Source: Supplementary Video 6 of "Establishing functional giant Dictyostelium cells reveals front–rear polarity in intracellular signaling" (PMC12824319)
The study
The authors enlarge Dictyostelium discoideum cells by partly blocking cytokinesis (the myosin II inhibitor blebbistatin plus shaking culture), giving multinucleated giant cells, and use fluorescent probes to ask how signals are distributed inside a single cell.

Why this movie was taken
It is one of a set (Videos 4-7) following cAMP in giant cells exposed to spontaneous cAMP signals, with no needle stimulation described. The cells express Flamindo2-RFP, a cAMP-sensitive fluorescent probe (it dims when cAMP rises) joined to a cAMP-insensitive red protein; the ratio RFP/Flamindo2 corrects for probe amount and cell shape. Left: the cell in false colour, probably this ratio; no colour key is shown. Right: cell outlines accumulated over time, apparently from purple (early) to red (late). The printed clock runs from 0 to 500 s, 101 frames, so about 5 s apart. Scale bar 20 µm. Whether Videos 4-7 show the same cell is not clear.

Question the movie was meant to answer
Where and when in the cell does the cAMP signal change, and how does this relate to how the cell outline moves?

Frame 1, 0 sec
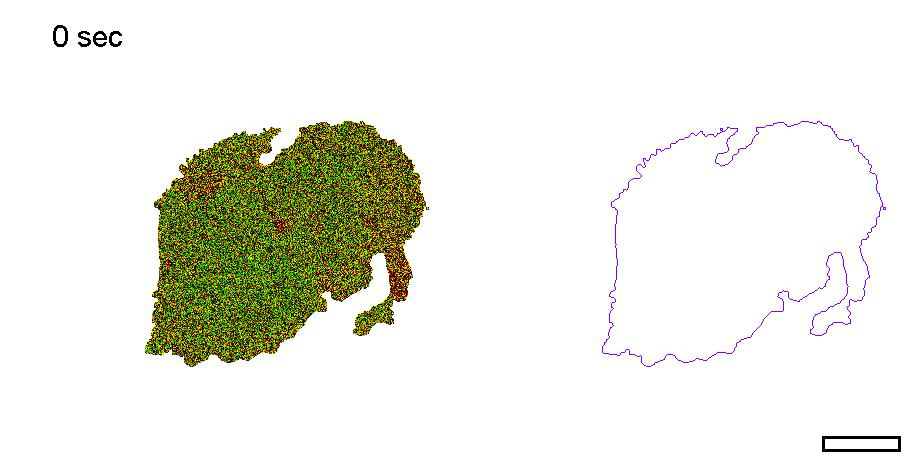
This Dictyostelium cell, probably left multinucleate by failed cytokinesis, spreads over roughly 70 µm, several times the usual 10-15 µm. That makes it large enough to ask whether cAMP is one shared level or can differ between distant regions of a single cytoplasm. In normal aggregating cells, extracellular cAMP binds the receptor cAR1, which steers actin assembly through G proteins and also activates the adenylyl cyclase ACA. The cell makes cAMP and secretes part of it, relaying the signal to neighbours; adaptation and phosphodiesterases then end the pulse. Flamindo2 reports the cytosolic pool, so the movie can test whether cAMP rises everywhere at once or travels across the cell, and whether the edge responds.

The cell is probably just finishing an earlier cAMP pulse. Companion Video 5 shows this same cell with the clock shifted by 250 s, and in it a pulse has just faded, clearing from the right flank and the narrow curved extension last. Those are where the ratio still stands out most here, along with a patch near the upper-left margin; thin cytoplasm in the extension may exaggerate the difference, and without a colour key its direction is inferred. The small interior spot is a separate, local feature. The finely ruffled margin suggests actin-driven protrusions at many sites. In Video 5 the extension grew out as a process while that earlier pulse was rising, so it is a former protrusion rather than a trailing tail.

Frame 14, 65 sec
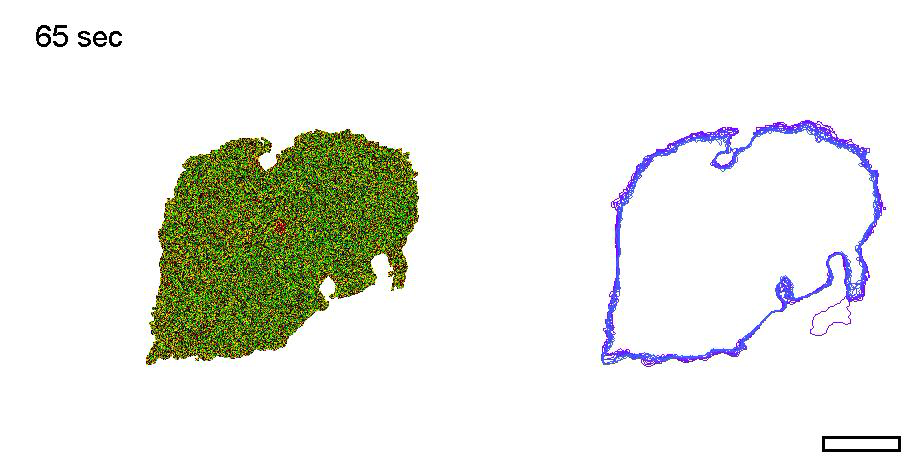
The cell settles to rest after the earlier pulse: no new cAMP wave crosses it, and it stays in place without choosing a front. Patches near the upper-left margin and in the extension fade within about 20-30 s, and the ratio of the whole cell keeps drifting the same way until about 60 s. This fits the last cAMP of the previous pulse being cleared, probably by phosphodiesterase, with diffusion levelling what remains. The small interior spot persists at the same site throughout, so it is more likely an organelle or inclusion that disturbs the probe ratio than a signalling event.

The accumulated outlines nearly overlap, apart from short, reversible excursions around the margin, probably local actin assembly that never consolidates into a leading edge, and a retreat of 1-2 µm along the upper margin. The extension's end disappears by 10 s, and its stump then thins, so this former protrusion is not being maintained. The exact moment of loss is uncertain, because the end is thin enough to fall in and out of the outline threshold.

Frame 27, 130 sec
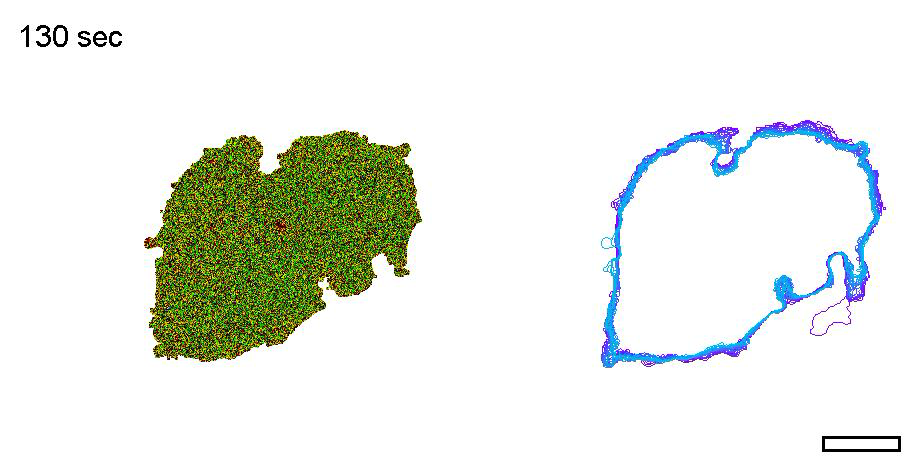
The cell is still between signals: no cAMP front has crossed it, and it has no dominant leading edge. The ratio makes one very small step throughout the cytoplasm between about 60 and 75 s and then holds steady to 130 s, with no origin or direction of travel. Such a step is not the gradual change expected of bleaching alone, but it is too slight and too uniform to call a cAMP pulse. The interior spot stays put, supporting a fixed structure.

The margin remodels only locally. A small bump on the previously smooth left side at 110 s has largely flattened by 120 s, and by 130 s a narrow-necked knob about 3 µm wide stands a little farther up that side. Brief actin-driven protrusion would fit, as would a pressure-driven bleb; outlines cannot separate them. The knob's different ratio is unreliable in so little cytoplasm. Meanwhile the pointed lower-left corner blunts, the lip over the upper notch draws back, and parts of the upper margin retreat slightly, so small gains and losses produce no net migration.

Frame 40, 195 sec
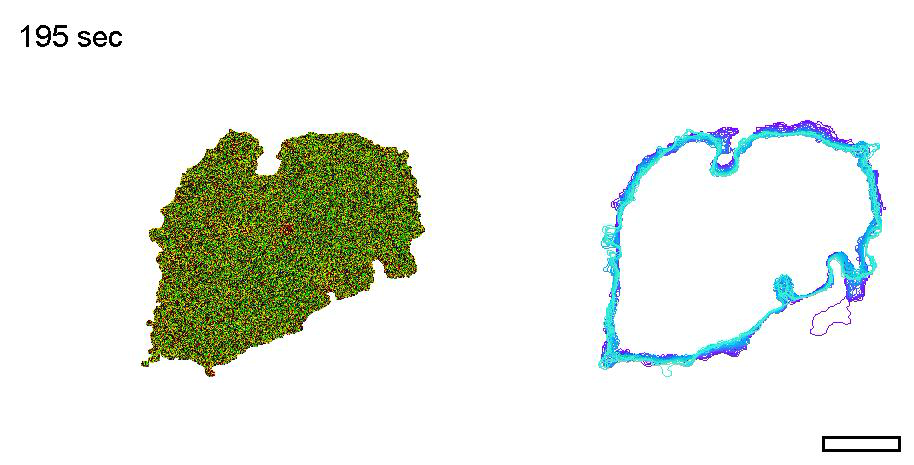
The cell is still waiting for a signal: the ratio shows no cAMP front and no sustained change from one side to the other, yet its edge is somewhat livelier than before. Small protrusions now recur along the left side. A spike stands at the upper-right corner from about 165 to 175 s and is largely gone by 185 s, another appears at the lower-left corner by 175 s, and a knob emerges from the lower margin by 195 s. With no matching ratio change in the nearby cytoplasm, these look like spontaneous actin bursts or blebs rather than responses to cAMP.

Two changes last longer. The thinned stump at the lower right fills out from about 160 s into a blunt lobe several micrometres wide, so this site can extend again after its earlier loss. The shoulder beside the upper notch also moves out by about a micrometre, while the rest of the upper-left margin hardly shifts. The cell's footprint grows by only about 3%, and the gains point in different directions, so it remains unpolarised overall.

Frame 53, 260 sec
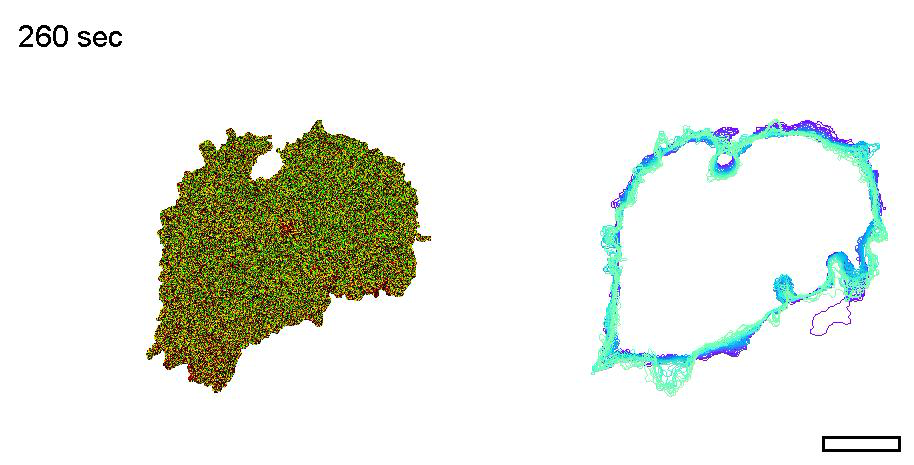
The cell is starting to commit to protrusion at particular sites, and its ratio may be departing from baseline. The small knob on the lower margin does not collapse like earlier ones: it lengthens into a finger by 205-215 s, then its base widens into a lobe roughly 8 µm long and over 10 µm wide by 260 s, as expected if actin assembly there is sustained. The upper-left edge also pushes out, and the lower-right notch fills in after 250 s. Meanwhile the left-side knobs and upper-right corner withdraw, so growth is becoming more selective, though still without one front.

From about 250 s, the ratio shifts around the lower-left lobe, and by 260 s more broadly along the lower cytoplasm. This may be the onset of a cAMP rise, but the lobe was growing first, and thin new cytoplasm could mimic it. The patch over the upper notch at 250 s is gone when the notch reopens, so it is probably thin bridging cytoplasm or a filled-in gap rather than a signal.

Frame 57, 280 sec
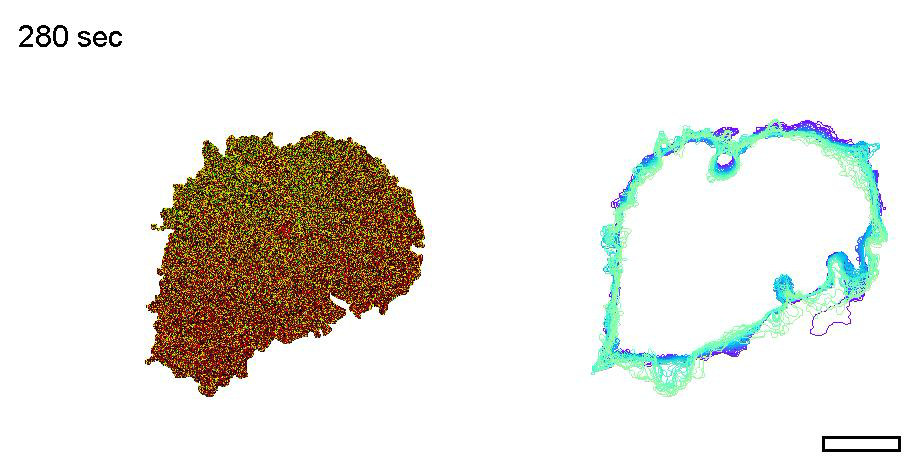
A cAMP signal is now probably sweeping up through the giant cell from its lower margin, led by the lower-left lobe. The ratio shift deepens around the lobe by 265-270 s, with the lower-right edge following closely, occupies much of the lower cytoplasm by 275 s, and by 280 s reaches mid-cell and the right flank, while the top lags. This spread into thick, established cytoplasm weakens the thin-lobe explanation for the change at 260 s; with no colour key, a rise remains an inference.

Many cell types give cAMP a diffusion coefficient of 136-780 µm²/s (PMC4726171), fast enough to level 60 µm within roughly 15 s, but heart cells give only about 32 µm²/s (PMC4872880). The gradient therefore suggests local production without proving it. An external wave activating cAR1 and ACA from the lower side could drive it, as could internal spread; the movie cannot separate them.

The cell spreads as the signal arrives: between 260 and 280 s its footprint grows by about 5%. The lower-right margin advances most, by some 4 µm, narrowing the cleft there, while the upper-right margin draws inward. The upper notch fills by 270 s before the main shift arrives, so not every edge change follows cAMP.

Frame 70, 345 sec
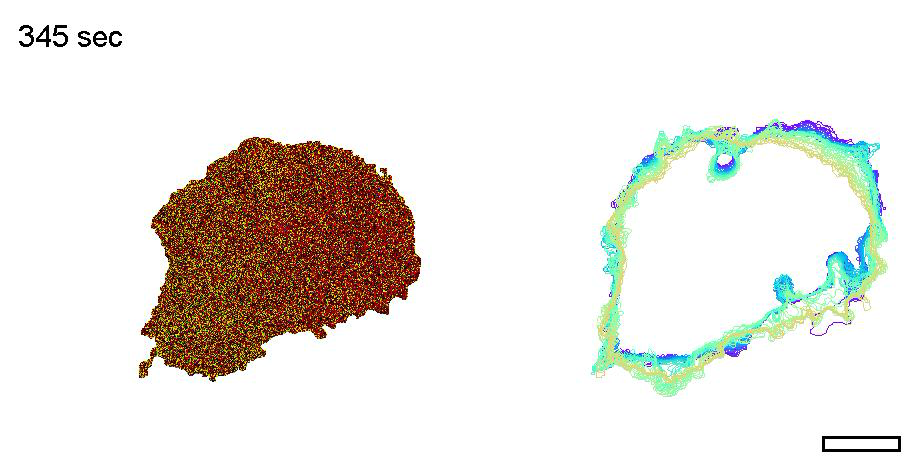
The cAMP signal has now probably crossed the whole giant cell, and its first recovery begins along the left side. The half-way point of the rise ran from the lower-left lobe to the upper-left shoulder in about 20 s, a front moving up the cell at roughly 3 µm/s, and the ratio peaks nearly everywhere by 320-330 s. By 345 s, the lower-left lobe and the whole left side are moving back toward baseline while the right side remains shifted. The upper-left shoulder, among the last regions to rise, is already falling with the lobe, so recovery does not simply follow the order of arrival. This ordered rise and recovery supports a travelling signal rather than bleaching or a thin-edge artefact. Local ACA adaptation with phosphodiesterase degradation could produce the recovery, though neither is imaged. A small area near the former upper notch lags, perhaps because its cytoplasm is thin.

The cell also reshapes during the signal: the lower-right cleft closes by about 290 s, when the footprint is largest, and small protrusions persist along that margin. The upper margin then draws inward and loses many projections, the left side becomes concave, and the lower-left lobe rounds and pulls back, leaving a small narrow-necked appendage. Contraction is probably accompanying selective protrusion, so the cell shifts slightly toward the side where the signal arose without forming a true front.

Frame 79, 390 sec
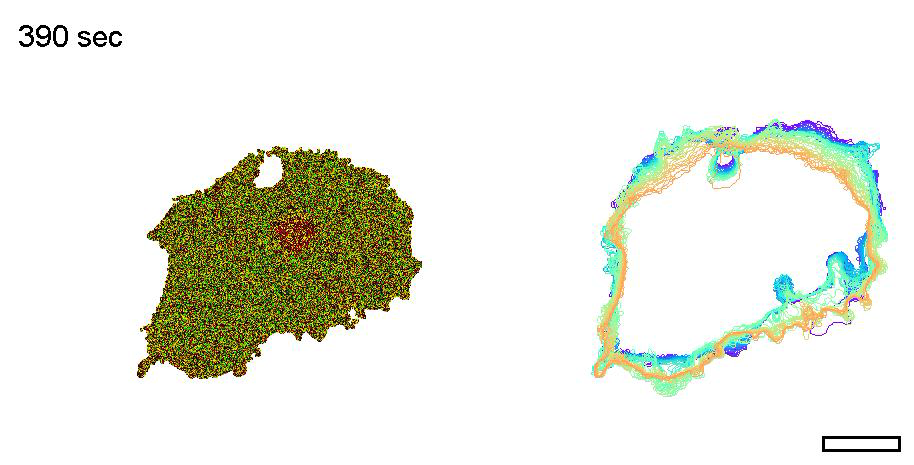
The giant cell is ending its probable cAMP pulse in a different order from the one in which it began. The rise ran from the lower margin upward, but recovery sweeps from left to right: it covers the left half by 355-360 s, while the right flank is still shifted, and reaches that flank by 375-380 s. The shift therefore lasts about 70 s at the upper left, which rose last but recovered early, and about 90 s on the right flank. A delay of fixed length after a single passing wave would not produce this; the off-switch probably has its own spatial control, such as local differences in ACA adaptation, cAMP breakdown or persisting stimulation from outside.

One interior patch, about 10 µm wide, stays shifted from about 355 s onward, outlasting its surroundings by more than 30 s. Freely diffusing cAMP could hardly remain confined there, so it is probably a thin or organelle-rich region, perhaps linked to the earlier interior spot, which lies at its edge. A fainter patch near the upper margin lies where the notch reopens by 390 s, supporting thin cytoplasm there.

The upper margin keeps retracting, especially on the left, while the lower margin holds and small protrusions persist along its right part. Contraction thus outlasts the pulse and moves the cell's centre only about 2 µm toward the lower side.

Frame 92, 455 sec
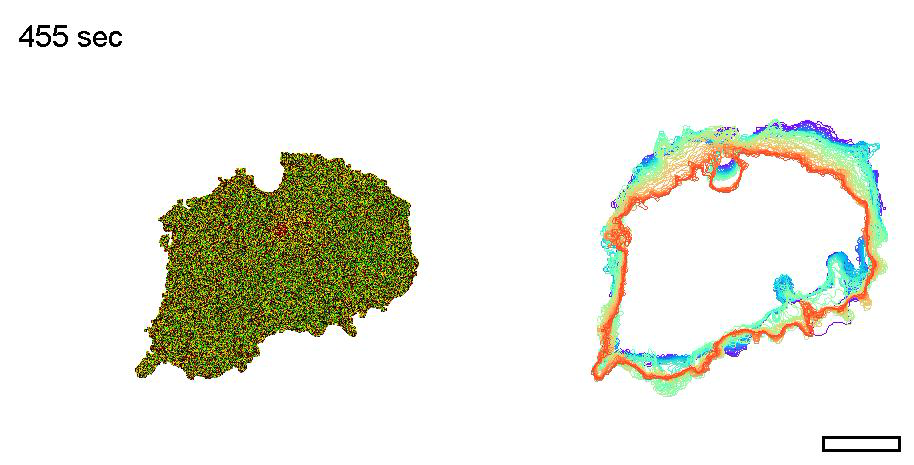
The giant cell is near rest again and stays there: no second probable cAMP pulse begins in the roughly 75 s after recovery. Its ratio levels off slightly short of the value before the pulse; incomplete clearance of cAMP or unequal bleaching of the two fluorophores could leave such an offset. In aggregating cells, pulses recur every several minutes while adapted receptor signalling and ACA recover, so this quiet interval could be refractory or simply lack a new stimulus.

The wide interior patch dims sharply between 390 and 405 s. What remains is a compact spot about 3-4 µm across at its old site, on the edge of a faint halo that marks where the patch was. The spot still fits a fixed structure, but the strong surrounding shift was transient, so a permanently organelle-rich region does not explain all of it. A probe-excluding contractile vacuole that filled and emptied is one guess.

The upper margin keeps losing material: the thin bridge over the notch opens by 405-410 s, nearly closes again at 425 s, and its left arm frays by 435-445 s and is withdrawn by 455 s. Small knobs come and go at the left shoulder, while the lower edge changes little. Local retraction thus outlasts the pulse, without a dominant new front.

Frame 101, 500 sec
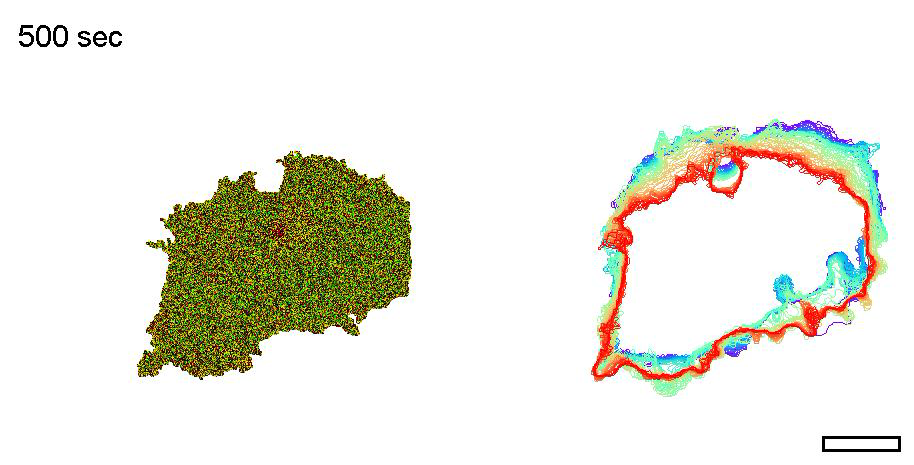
The giant cell stays close to its resting ratio, so the movie captures one complete probable cAMP pulse and no second. Only about 240-250 s have passed since that pulse began. Aggregating cells commonly pulse about every six minutes (PMC10865387), and this cell's own previous pulse, seen in Video 5, came about 370 s before this one, so no new pulse was yet due; the silence cannot distinguish a refractory cell from one awaiting a stimulus. The interior spot persists with its faint surrounding halo, still favouring a local structure over confined cAMP.

Upper-margin retraction has slowed to almost nothing: the newest outlines nearly overlap, and the notch stays open. A thin process is visible at the left shoulder at 485 s, almost gone at 490 s and back by 500 s, consistent with brief actin protrusion or thin cytoplasm near the outline threshold.

Overall, the signal rose from the lower margin and cleared from left to right, but the edge changed selectively. Some remodelling preceded the pulse and retraction outlasted it, so one pulse cannot establish that cAMP caused the shape change.

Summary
This giant Dictyostelium cell, probably multinucleate, reports cytosolic cAMP through the Flamindo2 ratio. In smaller aggregating cells, cAR1 activates ACA, while adaptation and phosphodiesterases end each pulse. The movie opens on the tail of an earlier pulse: Video 5 is the same cell, its clock offset by 250 s. The ratio settled by about 60 s, and until 195 s brief edge excursions gave the cell no front. From about 200 s a finger on the lower-left margin grew into a lobe. Around 250 s the ratio shifted there, then along the lower margin, reaching mid-cell and the right flank by 280 s, much of the top by 290-300 s, and a peak nearly everywhere by 320-330 s. Recovery began along the left side by 345 s and reached the right flank by 375-380 s, so the cell probably carried one travelling cAMP pulse, about 370 s after the previous one. The cell spread by about 5% as the signal arrived, the lower-right cleft closed, and the upper margin then retracted until about 455 s. At 500 s the ratio was near, but slightly short of, its earlier baseline.

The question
The movie answers where and when clearly, provided the ratio shift is a cAMP rise, which the missing colour key leaves inferred. The signal rose from the lower margin upward but cleared from left to right: the 280 s frame shows the lower cytoplasm shifted while the top lags; 345-360 s shows the whole left side recovering first; 390 s shows most of the cell recovered.

It answers the relation to shape only partly. The lower margin gained and the upper margin lost, displacing the cell's centre about 6 µm between 195 and 500 s toward the side where the signal arose. The fastest gain, about 4 µm at the lower right in 20 s, coincided with arrival. However, the lobe began before the shift, upper-right retraction began before the top shifted, and retraction outlasted recovery. One pulse shows association, not cause.

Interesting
First, rise and recovery took different directions, roughly a right angle apart, so the shift lasted about 70 s at the upper left and 90 s on the right flank. The preceding pulse in Video 5 showed the same turn. On and off may therefore be controlled separately, for example by local adaptation or breakdown. Timing is secure, mechanism is not. Imaging cAMP outside and inside the cell together would test it.

Second, the lobe preceded the local ratio shift by roughly 45 s. Receptor-driven actin assembly is faster than cAMP synthesis in normal cells, so the edge may have sensed external cAMP first; chance is also possible. Confidence is low. Imaging LifeAct and a Ras sensor with Flamindo2 over many pulses would test it.

Third, the rising front crossed the cell in about 20 s, near 3 µm/s, about half the 0.4 mm/min of population waves (PMC5874059). External passage, relay through the cell or slowed diffusion could each explain this. Photo-uncaging cAMP at one end, with and without ACA, would help separate them.

Fourth, the patch around the interior spot stayed shifted about 30-40 s after its surroundings recovered, then dimmed by 405 s. A filling and emptying contractile vacuole is a weak guess; Dajumin-GFP could test it, paired with a spectrally distinct cAMP probe.

